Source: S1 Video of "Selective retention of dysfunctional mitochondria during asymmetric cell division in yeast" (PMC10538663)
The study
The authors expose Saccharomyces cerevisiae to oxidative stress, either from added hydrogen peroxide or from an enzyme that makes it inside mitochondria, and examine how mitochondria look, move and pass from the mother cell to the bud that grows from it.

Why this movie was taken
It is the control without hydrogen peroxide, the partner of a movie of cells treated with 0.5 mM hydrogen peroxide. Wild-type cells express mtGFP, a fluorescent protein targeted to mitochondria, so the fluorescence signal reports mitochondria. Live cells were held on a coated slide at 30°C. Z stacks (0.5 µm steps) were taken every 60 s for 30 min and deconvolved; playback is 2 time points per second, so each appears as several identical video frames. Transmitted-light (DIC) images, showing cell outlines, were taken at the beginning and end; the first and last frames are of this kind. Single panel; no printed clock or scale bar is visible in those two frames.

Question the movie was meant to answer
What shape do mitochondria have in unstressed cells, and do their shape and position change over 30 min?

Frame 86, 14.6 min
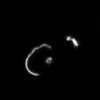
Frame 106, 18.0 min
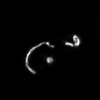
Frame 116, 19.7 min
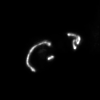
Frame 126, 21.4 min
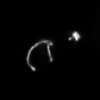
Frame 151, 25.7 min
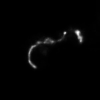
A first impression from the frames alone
The long tubule enters the bud only after the bud-facing mitochondrion rejoins it. Frames: every early bud-directed branch arises from the three-way junction with the bud-facing arm (4.3-11.1 min). While that arm is separate, as rod or ring (12.9-20.6 min), the long tubule's free end reaches toward the neck, curls and draws back (18.0-20.6 min) but never visibly crosses. The arm meets the tubule at 21.4 min and a strand crosses by 24.0 min. Inference: the bud-facing piece may supply something needed for entry, such as Myo2 adaptor sites, slack membrane or access to an actin cable. The notes list transfer episodes and rejoining separately, without this link. Coincidence, or a cell-cycle change in actin cables, could produce the same order in one pair.

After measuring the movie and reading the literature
Bud entry resumes after a small mitochondrion rejoins
In one untreated yeast cell (one episode), a mitochondrial strand entered the bud 2-3 minutes after a small neck-side mitochondrion touched the mother's long tubule, but the signal budget fits the small piece itself having moved, and nothing here shows that rejoining is needed.

First, what could not be tested: whether the small piece causes entry, and whether contact means fusion. The movie is one single-colour projection of one mother-bud pair, with one separate-then-joined episode.

Seen: a long cortical tubule lies in the mother, a short arm beside the neck, and a compact mass in the bud. The movie holds 30 time points one minute apart. With the neck line corrected for drift, nothing attached to the mother crosses from 10 to 21 min. The best mother-to-bud path has grey 0-2 then, whereas the same search finds bridges at 2 and 23-28 min. The arm touches the tubule in projection at 20 min and a strand is well inside the bud at 23 min.

Two parts of the description fail. At 7 min the arm is detached and alone reaches 8.4 pixels past the neck, so early branches do not always spring from a junction. At 3, 4, 20 and 21 min contact exists without entry.

It is also doubtful that the long tubule enters. The arm held 12% of the signal; it disappears and a strand of about 13% appears, while the tubule stays near 54%. Without component thresholds, mother-side signal falls by 8%, no more than the arm held. Against this, the split fails at other thresholds, and shares drift by 5-8% without any transfer. I infer, at about 0.55, that the arm supplied most of the strand.

Other movies are less decisive than I first wrote. In S4 an unbranched maternal end enters a new bud (frames 198-203), so a three-way junction is not required; yet a neck-side piece had rejoined at frame 193, a similar order to the one proposed. S3 is ambiguous because the bud strand faces the maternal end. In S8, tubules without Fzo1 enter buds, so fusion is not required, but one stray tip entered only beside a tubule already there. S2 and S5 do not test the idea.

The source paper reports efficient inheritance in dnm1 fzo1 control cells (Fig 4B), and its figures related to this movie show stills and class counts, not entry sequences. The nearest paper opened describes the largest mitochondrion extending its longest branch into the bud, then being cut at the neck. Left as new is one ordering, in one cell, with a possible second in S4. Timing of actin changes could produce it equally. The dependence is not supported; it is not excluded either.

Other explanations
1) Coincidence or cell-cycle timing of actin: FOR: only 1 episode; contact without entry at tp3, 4, 20, 21. AGAINST: not testable here, no actin or cycle marker. About 0.25 as the sole cause; it may also set the time in the best explanation.
2) The arm supplies something the tubule needs (first reader): FOR: the order in this pair; in S4 a neck-side piece is separate at frame 188, joined at 193, and the tip enters at 198-203, a similar order. AGAINST: the S4 entering end is unbranched (1 of 1 clear first entry), so a three-way junction is not required; after frame 208, when a piece is left in the bud, an undivided maternal tubule is again continuous with it at 213, though the bud piece may have reached back. In S8, tubules of cells lacking Fzo1 and Dnm1 enter buds, so fusion is not required; but the green tip strays at frames 83-93 and enters at 98 only alongside a magenta tubule already in the bud, which leaves contact without fusion open. Fig 4B shows mostly efficient inheritance in dnm1 fzo1 controls. The required test (many pairs, laser cutting, Myo2 or Mmr1 marker) cannot be run. About 0.15 for this cell.
3) Artefact: a bridge hidden below about grey 2, or contact at tp20 only in projection. Drift was corrected and no bridge was found. About 0.05 for the separate-then-cross order being false; false fusion remains possible.

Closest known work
Nearest opened: PMC10703421: in budding yeast the largest maternal mitochondrion extrudes its longest branch into the bud and the bridge is cut at the neck, in over 90% of inheritance events. Same: a branch enters and is cut. Differs: here, in one pair, a smaller arm seems to supply the strand and entry resumes after it rejoins; the passages I read do not discuss rejoining. What is left as new is that one ordering, untested as a cause.
PMC10538663 (opened, source): see above; dnm1 fzo1 tubules enter buds without fusion.
PMC5766657 (opened, review): Num1 and Mfb1 hold mitochondria in the mother, Mmr1 in the bud tip; no entry sequence in the passages read.
PMC4742906 and PMC10783438: abstracts only. PMC4803304: not in the open collection; its title says anchorage and fusion contribute to inheritance, so it may hold the closest result and was not checked.

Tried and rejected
Hidden bridge: bottleneck analysis with positive controls found none. Neck misplacement: shifts of -3 to +6 px leave a bud-side rise. Threshold dependence: a position-based split without a component threshold gives a mother-side fall of 0.08, consistent with but not proof of arm transfer. My earlier claim that S3, S4 and S8 are 3 counter-examples was withdrawn: in S3 (frames 113-118) the maternal end advances 12 px but the bud strand faces it and recedes 8 px, with no neck position for that time; in S4 a rejoining preceded the entry; in S8 the green tip enters beside another tubule. A contact-versus-crossing statistic was not used: 1 episode, serially dependent. Absolute intensity was not used: each time point peaks at 255. Seven searches returned no title or opening that states rejoining before entry.

